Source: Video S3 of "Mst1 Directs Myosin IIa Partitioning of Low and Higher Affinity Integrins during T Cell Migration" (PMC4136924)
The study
The authors use mice carrying a hypomorphic mutation in the gene for the kinase Mst1 (Mst1 h/h) and compare their CD4 T cells with wild-type ones, testing how Mst1 takes part in chemokine-driven T cell migration and in adhesion through the integrin LFA-1.

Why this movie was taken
It is one of two example movies of Mst1 h/h cells, paired with two of wild-type cells filmed for comparison. Purified mouse CD4 T cells were placed in chamber slides coated with ICAM-1 (the ligand of LFA-1) and exposed to the chemokine CCL19. Imaging is live differential interference contrast (DIC): greyscale, no fluorescent marker, with light and dark edges showing relief and not the amount of any molecule. Single panel, 100 frames, 300 by 318 pixels. Frame interval, total duration and scale are not given, and no clock or scale bar is visible in the frames supplied.

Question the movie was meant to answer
How do Mst1 h/h CD4 T cells move and change shape on an ICAM-1 surface with CCL19?

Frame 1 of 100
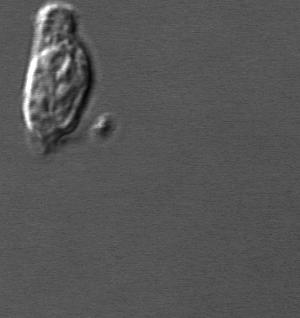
A CD4 T cell crawls by keeping a distinct front and rear. CCL19 binds CCR7, and the resulting signals, including Rap1, switch on LFA-1 so that it grips ICAM-1. Actin polymerisation pushes a thin lamellipodium forward, while myosin II contracts the body and helps the rear, or uropod, let go. In other T cell work, Mst1 acts downstream of Rap1 and its partner RAPL to help polarise the cell and deploy LFA-1. The experiment asks how a cell with impaired Mst1 coordinates gripping, pushing and releasing. DIC shows shape and relief, so integrin activity has to be inferred.

This Mst1 h/h cell is already polarised: it is elongated, with a broad body and a narrower, granule-filled extension at one end. The large, smoothly bounded compartment filling the body is probably the nucleus. At the opposite end, a faint, low-relief veil spreads beyond the body, as a thin lamellipodium would. The granular extension is probably the uropod, since T cells usually carry their organelles behind the nucleus, so I expect the cell to advance veil-first. One still cannot confirm that, or show whether the cell is moving. The small round body beside it could be debris or a cell fragment; nothing visible joins them.

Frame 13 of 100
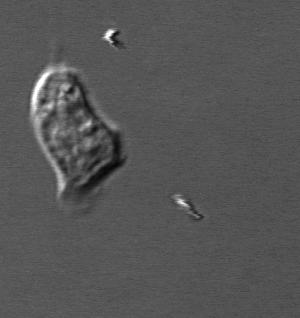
The cell crawls veil-first, confirming that the granule-filled extension is the uropod, but its front and rear advance out of step. At first the front stalls while the uropod keeps coming forward, so the body shortens and rounds up ahead of a narrow neck. Myosin II contraction at the rear probably drives this, with the front too weakly anchored or too slow in actin growth to advance.

A ruffled protrusion then pushes out, the body lengthens behind it and the neck disappears. By now the cell has a broad, angular front with a fresh thin veil, angled slightly away from its original axis. Faint threads trail from the rear, probably membrane tethers at late-releasing attachments.

The small round body stays nearly still as the cell slides past, fitting stuck debris; it is no longer distinct now. Reduced Mst1 function evidently still permits polarity and crawling here, though wild-type comparison is needed to judge the stalling.

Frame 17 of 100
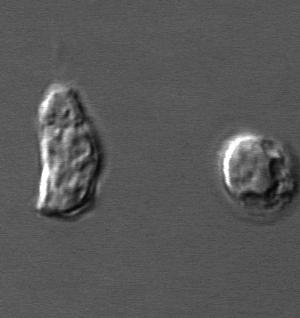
The cell moves in two out-of-phase steps, front first and then rear. The leading end narrows and pushes a thin veil forward while the uropod barely moves, stretching the cell. The front then stops gaining ground, a small side ruffle appears at its corner, and the uropod closes up. This fits actin-driven extension followed by myosin II-driven rear retraction, with the front apparently holding well enough for the body to be pulled after it.

The angled shoulder seen earlier is drawn in, leaving a slimmer, straighter cell ending in a broad, nearly flat front. One protrusion therefore won out over the other, probably as Rac activity and actin growth concentrated there. Faint threads still trail from the uropod, so some rear attachments probably release late.

A second, rounded cell sweeps past, at first out of focus. Its fast, shape-independent travel indicates drifting in the medium rather than crawling, so it probably has not adhered; the crawling cell shows no clear response.

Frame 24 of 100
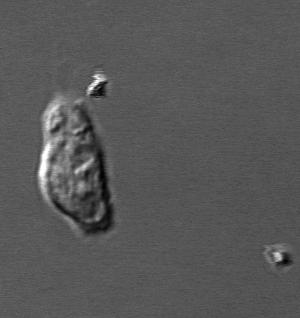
The cell renews its leading edge by giving up one front and building another, turning slightly as it does so. First the flat front stops advancing and its sharp corner is drawn in, so the body rounds up and the neck ahead of the uropod returns. Myosin II contraction with weakened actin growth or front adhesion would explain this.

A thin veil then emerges at the opposite side of the front, and the body tapers toward it. The veil spreads and later gains relief, probably as it thickens or lifts into a ruffle. The neck softens as the cell lengthens again. The uropod gains little ground; it widens and becomes cleft, with faint threads still behind it, consistent with slow rear release. Repeated stalling and re-protrusion suggests polarity outlasts any single lamellipodium, though whether reduced Mst1 causes the stalls remains open.

The rounded cell has left, supporting drift without firm adhesion. A particle passes the uropod, perhaps touching it briefly, without an obvious response.

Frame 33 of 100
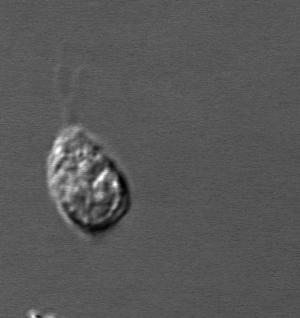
The cell is in a rear-retraction phase: its uropod closes up steadily while the front gains almost no ground, so the body shortens into a broad teardrop. The front taper and spread veil are drawn in, leaving only a faint fringe. The cleft and neck disappear as the granule-filled rear is packed against the body, consistent with myosin II contraction pulling the rear toward a front that holds its place but is not extending.

Two small protrusions fail meanwhile. One pushes out from a flank, briefly forming an angular shoulder before being absorbed; a smaller ruffle then appears on the opposite flank and is gone soon after. Actin can evidently still polymerise at several sites, but none becomes a stable new front.

Faint threads behind the uropod lengthen while their far ends stay roughly in place, strengthening the reading that they are retraction fibres, probably held partly by LFA-1 on ICAM-1. The rear as a whole still releases, so here the limiting step looks like renewed front extension; linking that to reduced Mst1 needs the wild-type movies.

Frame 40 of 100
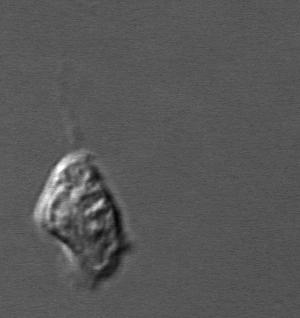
The cell ends its stall by starting two competing fronts and keeping one. From the compact teardrop, thin veils emerge almost together at the two corners of the front, and the edge between them becomes concave as the body is drawn toward both. The flank veil spreads widely first, then narrows into a thicker, pointed lobe and is drawn in to a blunt shoulder. The other, closer to the existing axis, keeps extending, and the body follows into it as a tapered lobe with a thin fringe and a small side ruffle.

Rac-driven actin growth probably became concentrated at the winning site, helped by firmer LFA-1 grip or by membrane tension suppressing its rival; DIC cannot separate these.

The uropod also creeps forward, but less than the front, so the cell lengthens again. The retraction fibres grow fainter and their fork is harder to see, perhaps as they release or thin. This Mst1 h/h cell can therefore still resolve a split front and restore a single direction.

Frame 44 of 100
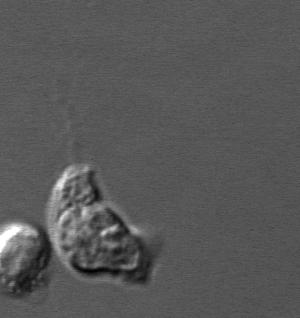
The cell turns by replacing its winning front with another and bending its body toward it. The lobe that had just outcompeted its rival broadens into a blunt front, then loses its fringe and becomes a smooth, rounded edge. The losing flank shoulder is absorbed. A thin veil then opens at the opposite front corner and spreads, and the body tapers into it. Actin growth has probably shifted there while cortical contraction smooths the old front, so the single direction I described earlier was only temporary.

The uropod creeps forward but keeps its old orientation, so the neck returns and the cell curves like a comma. The retraction fibres remain visible and lengthen as the rear advances, which argues against the wholesale release I suggested.

A second, rounded cell appears close to the outer side of the bend only after the new veil has formed, so contact with it probably did not trigger the turn.

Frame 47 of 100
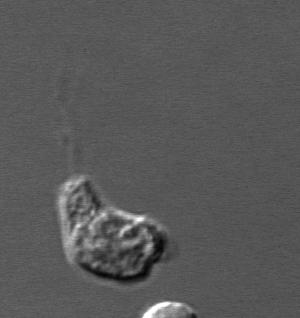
The cell commits to its turn by moving its body into the new front, so that this lamellipodium now carries the whole cell. The spread veil first thickens into a ruffled lobe with a small peak at the inner corner of the bend. The nucleus-filled body then fills in behind it, and the lobe rounds off with only a short, faint fringe ahead. Actin growth probably slows there while cortical contraction smooths the edge, much as in earlier stalls.

The uropod creeps forward and narrows but still points along the old direction, leaving the cell sharply bent. Its retraction fibres stay in line with that old path, so remaining rear attachments may be holding it back from swinging round. The front has therefore reoriented before the rear.

The rounded cell sweeps around the outer side of the bend, briefly touching or nearly touching it, then moves away without an evident response from the crawling cell. It is probably drifting, though weak rolling cannot be excluded.

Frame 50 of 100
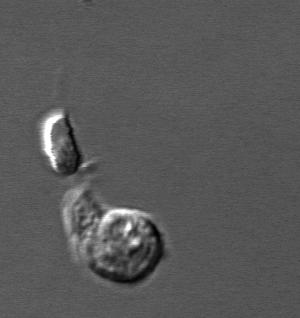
The cell stalls again, and this time its body rounds almost into a ball. The last fringe and the small peak at the inner bend are absorbed, and the front gains no net ground while the outer corner of the bend is drawn in. Cortical myosin II contraction, with actin growth at the front too weak to oppose it, probably pulls the body together; its smooth outline and stronger relief suggest it also becomes taller.

The uropod creeps forward only slightly. A thin, pale margin persists along its outer flank as the body withdraws, perhaps membrane still held to ICAM-1. The cell thus keeps a rear even without a visible lamellipodium.

A second, elongated cell arrives beside the retraction fibres after rounding has begun, so it did not trigger the stall. It shifts toward the uropod with a short process projecting near its tip. It could be weakly adherent or caught on the fibres, but firm contact is not clear.

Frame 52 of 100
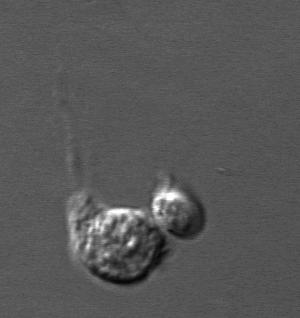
The crawling cell stays stalled, but it begins to probe its edge again. A faint fringe appears at the front and is gone almost at once, then a small jagged ruffle emerges on the side away from the uropod, close to where the visiting cell has arrived. Actin can therefore still polymerise locally, but no protrusion is yet strong enough to draw the body forward. The uropod closes up slightly and its boundary with the body softens as granular texture extends across both; this could be cytoplasm packing over the nucleus or a small focus shift.

The visitor, probably the same cell judging by its short process, moves quickly from the uropod tip into the hollow on the inner side of the bend, where it looks wedge-shaped, and then along that same side to the end of the body furthest from the uropod, where it looks rounder. Tumbling or rolling along its neighbour, perhaps with weak contact, fits better than crawling. The retraction fibres remain in place, so my suggestion that it was caught on them now looks unlikely. The ruffle follows its arrival, but one coincidence cannot show that contact caused it.

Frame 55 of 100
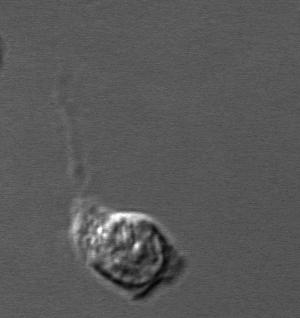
The cell tries to break its stall by building a new lamellipodium, as actin growth becomes strong enough to spread membrane beyond the contracted body. The jagged flank ruffle gives way to a faint veil nearby, which widens into two lobes. One lobe flattens and spreads furthest, while the other keeps a sharp, raised edge, perhaps a fold or ruffle. The body becomes angular but moves forward only slightly, so protrusion is leading and traction has yet to follow; whether the stall is over remains open.

The new front lies roughly opposite the uropod, so the cell straightens out of its bend. The uropod creeps forward while its retraction fibres persist along the old path.

The visitor separates, lies lens-shaped a short distance away, then is swept out of view. Such rapid departure argues against firm adhesion. The veil keeps growing after it leaves, so sustained contact is not needed, though a brief mechanical trigger cannot be excluded.

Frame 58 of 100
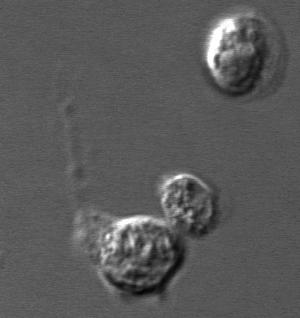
The cell loses its new lamellipodium and rounds up again, so the protrusion did not end the stall. Both lobes of the veil shrink as the body moves slightly into their base and becomes nearly circular, leaving only a low, uneven fringe with small projections at the front. Cortical contraction probably overtakes actin growth before the protrusion gains a firm LFA-1 grip.

The body shifts forward a little more than the uropod, which becomes fainter and lower in relief with a clearer boundary. It may be thinning as its contents are drawn toward the body, though a focus shift could contribute. The retraction fibres persist, but a bead-like swelling appears on their far part after another cell passes over it, perhaps membrane gathered or disturbed there.

That rounded cell keeps travelling and touches the body's flank as it goes by. The veil was already shrinking before it arrived there, so flank contact did not start the collapse. A third cell enters separately, probably drifting.

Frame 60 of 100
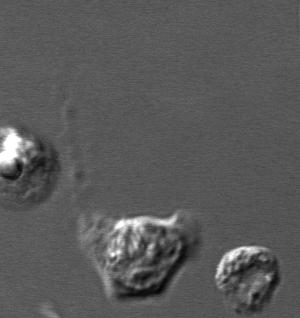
The cell resumes protruding at several places on its edge, so the latest rounding was again only a pause. Two short spikes first grow from the corners of the front with a hollow between them. The body then fills the hollow, leaving a blunt, nearly straight edge with a sharp corner, as if cortex under tension were stretched between anchored points. Meanwhile a small peak on the opposite flank opens into a thin veil with a raised ridge, probably a new actin-driven lamellipodium. With at least two candidate fronts and little body movement, no direction has been chosen.

The neighbour that touched the flank moves on without stopping, so its contact was brief. The veil forms near that contact site; a pulled membrane tether or local signal could have seeded it, but coincidence is equally possible.

The uropod creeps forward slightly and its retraction fibres persist. Another rounded cell appears beside the fibres, probably drifting, without clear attachment.

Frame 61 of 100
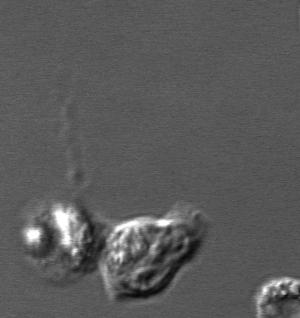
The cell begins to settle the contest between its candidate fronts by moving its body into the flank veil. The veil extends a little further, and the body bulges into its base as a tapered lobe with a thin, ruffled fringe. The rival blunt edge gains no ground: its corner nearer the lobe is drawn in to a smooth slope, while the far corner stays sharp, perhaps still pinned to ICAM-1. Actin growth is probably concentrating in the lobe while cortical contraction pushes cytoplasm into it, but earlier winning fronts collapsed, so this choice may also be temporary.

The large rounded cell that was beside the retraction fibres shifts abruptly to the uropod and touches or overlaps it, hiding whether the rear retracts. Such a jump fits drifting; its blurred detail suggests it lies partly above the focal plane. The veil was already present before it arrived, so this contact did not start it. The fibres remain along the old path, and the earlier neighbour continues to move away.

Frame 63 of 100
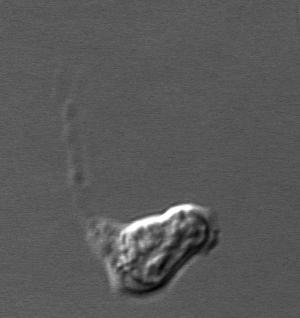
The cell carries through its choice by moving its body into the flank lobe, giving it one dominant front. Cytoplasm fills and broadens the lobe, which ends in a smooth, rounded edge. The veil first wraps around the tip, then shrinks to a faint fringe and a small jagged ruffle at the outer corner. The front gains only a little ground, so actin growth may be slowing as cortical tension rounds the lobe; earlier, this appearance preceded stalls.

The uropod, uncovered as the drifting neighbour leaves, has stayed nearly in place. The body draws away from it, exposing a flat, granular rear still aligned with the retraction fibres. The rival front's far corner also stays put, with a pale margin beside the withdrawing body, strengthening the idea that membrane remains pinned there. Body movement is thus outpacing rear release.

The rounded neighbour sweeps past that corner, touching or nearly touching it, then disappears. The cell keeps its direction, so this brief encounter does not visibly redirect it.

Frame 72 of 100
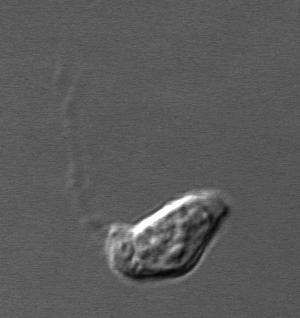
The cell completes another stall-and-restart cycle, and this time its rear follows the turn. The lobe first rounds off and the body contracts into a compact oval, as its smooth edge had hinted. The pinned far corner is drawn in early and its pale margin fades soon after, so that attachment has probably released. Small ruffles at the front's outer corner come to nothing, leaving a flat edge with a sharp corner.

The uropod meanwhile closes up on the body, probably by myosin II contraction. A thin veil then spreads quickly from the opposite front corner, and the body tapers into it, lengthening the cell along nearly the same heading as the lost lobe. Direction has thus outlasted the collapse of one protrusion.

The uropod ends compact, rounded and higher in relief. Its retraction fibre now bends where the old path meets the new one, as expected if older attachments hold while the rear swings round. Reduced Mst1 function therefore still permits rear release here, though it lags the front.

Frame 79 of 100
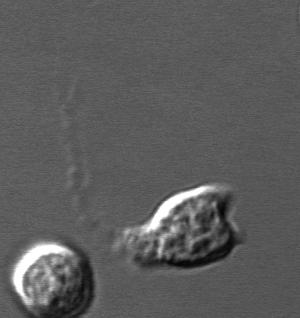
The cell's front splits again before the new lamellipodium has carried it far. The veil at the leading corner shrinks to small ruffles and a brief spike, then a thin lobe with a raised ridge pushes out at the other front corner. That lobe narrows to a point while a faint veil persists at the first corner, and the edge between them becomes concave. Actin growth or LFA-1 grip is probably holding both corners as contraction draws in the cortex between them. The front gains little ground and no winner has emerged.

The uropod keeps closing up on the body and narrows into a ragged, granular tail behind a renewed neck, so its compact form was temporary. It now lies closer to the new heading. Behind it, a faint row of beads still runs along the turn to the old retraction fibres, so the trail remains traceable to the rear; probably membrane is being paid out or left at late-releasing attachments. The older fibres stay in place.

A rounded cell arrives quickly behind the uropod without visible contact, probably drifting. The second lobe appeared before it came into view, so it is unlikely to have caused the split.

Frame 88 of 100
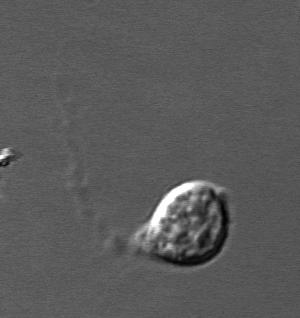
The cell fails so far to turn its split front into a stable new lamellipodium and enters another rear-retraction stall. The narrow point is drawn in first, while the other corner makes a brief ruffle; the concave edge between them flattens, then bulges smoothly as the body becomes a teardrop. Neither corner has won yet, probably because cortical contraction outpaced actin growth or LFA-1 grip was too weak to hold the protrusions. A small ruffle at the surviving corner shows that actin can still push there, but the front gains no net ground.

Meanwhile the uropod closes up, and its broad, ragged tail becomes a short, tapered cone, fitting myosin II-driven retraction. It leaves a faint patch near where its tip had been, extending the beaded track toward the old retraction fibres, probably as membrane left on late-releasing attachments. Two very fine threads also appear behind the rear, angled away from that track. They stay in place as the rear withdraws, so they are probably further retraction fibres, and the rear was evidently held at several separate sites. The rounded neighbour leaves early, supporting drift.

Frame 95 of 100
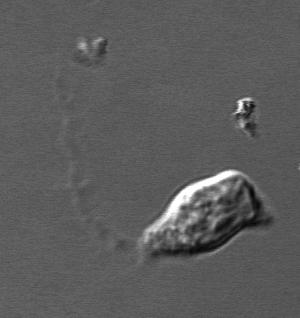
The cell breaks its stall by turning the small surviving-corner ruffle into a full lamellipodium, so that corner wins the earlier split. Ruffles first multiply around the front, then actin growth evidently concentrates at this corner, where a thin veil spreads well ahead of the body. Cytoplasm next fills the veil as a rounded lobe behind a brief waist, which widens as the body follows. Firmer LFA-1 grip and cortical contraction behind the lobe probably drive this filling, though DIC shows neither.

The uropod barely advances, so the cell lengthens by front extension, and its granular rear merges smoothly with the body. The patch behind it stays in place, supporting membrane left on the substrate. The lobe's leading edge then becomes smooth while a pointed veil persists at the opposite corner, hinting at another shift of front.

Fragments drift past, one touching or nearly touching the uropod, but ruffling had already begun.

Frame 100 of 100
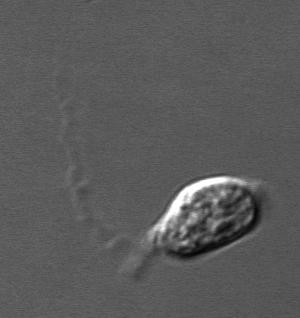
The cell ends the movie in another contraction phase, but with a new feature: its rear puts out a thin sheet. At the front, the pointed veil shortens to a ruffle and is absorbed, so the shift of front I suggested does not happen. The body rounds into a smooth oval with no forward gain, until a faint fringe at the lobe's corner shows protrusion starting again.

The granular rear draws into the body while the low-relief sheet lengthens and widens behind it, angled away from the old beaded track. Its tip moves outward, so it is not simply membrane left behind, but it follows the line of one of the fine threads already stretched from the rear and slows near that thread's far end. Existing attachments therefore probably guide it. Slack uropod membrane could be spreading along the thread as the cortex contracts, or actin could be pushing there during briefly weakened front-rear polarity; DIC cannot separate these.

Overall, this Mst1 h/h cell migrates through repeated protrusion, collapse and rear retraction, with late-releasing attachments marking its curved path. Whether reduced Mst1 causes that instability requires the wild-type movies.

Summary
A CD4 T cell crawls by coupling actin-driven protrusion, LFA-1 grip on ICAM-1 and myosin II contraction that frees the rear. CCL19 signals through CCR7, partly via Rap1, to promote grip and polarity. DIC shows only the resulting shape changes, and times are frame numbers because no interval is given.

This Mst1 h/h cell began polarised, with a granule-filled uropod behind a thin veil. It moved veil-first in alternating front-extension and rear-retraction steps (frames 1–33). It resolved a split front by frame 40, then replaced that winner and bent (44–47). It stalled almost as a ball (50–52), tried a veil (55) and lost it (58). It then chose a flank lobe (61–63), and its rear later followed the turn (72). The front split again (79) and the cell stalled (88). It restarted (95) and ended contracted, with a thin rear sheet (100). In all, it travelled nearly two starting body lengths along a sharply curved path, ending about 1.3 lengths from its start, and left persistent retraction fibres.

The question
This movie answers the question partly. It shows clearly that this Mst1 h/h cell can polarise, crawl, turn and free most of its rear on ICAM-1 with CCL19 (frames 1–40 and 63–72). Movement is intermittent: lamellipodia form, compete and often collapse, so the cell alternates between elongated (1, 63), angular (40) and rounded (50, 58) shapes. The uropod commonly lags behind the front, leaving attached membrane (55, 63, 88).

It cannot show that reduced Mst1 causes this instability. In the paired movies, one wild-type cell also splits its front, keeps one branch and shortens again while threads trail behind, so these features alone are not specific to the mutant. The other wild-type cell keeps a broad front and holds a fairly straight course, but the second Mst1 h/h cell also covers about three body lengths in some 30 frames. Without scale or interval no speed can be compared, and DIC does not report LFA-1 activity.

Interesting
1. The cell leaves a lasting trail. Its fibres stay in place and look beaded from about frame 53, so they may include membrane shed at strong adhesions; in human T cells on ICAM-1, blocking calpain leaves trails of shed LFA-1 (PMC2994845). I am confident the trail persists, but unsure of its composition. Membrane dye with LFA-1 labelling, or interference reflection imaging, would test this in both genotypes.

2. The front reorients before the rear (47, 63), and between 63 and 72 the heading outlasts a collapsed lamellipodium. Rear attachments or a stable internal polarity may hold direction. I am moderately confident in the pattern, less so in its cause. Imaging Rac and myosin II reporters, then cutting the fibres with a laser, would separate these possibilities.

3. A thin sheet grows outward from the rear late on (95–100), along a fine thread already present by about frame 82. It could be slack membrane spreading along that attachment, or actin-driven protrusion during weakened polarity. I am confident it follows the thread, but not of its cause, from one event. LifeAct and membrane markers, with event counts in wild-type and Mst1 h/h cells, would distinguish them.

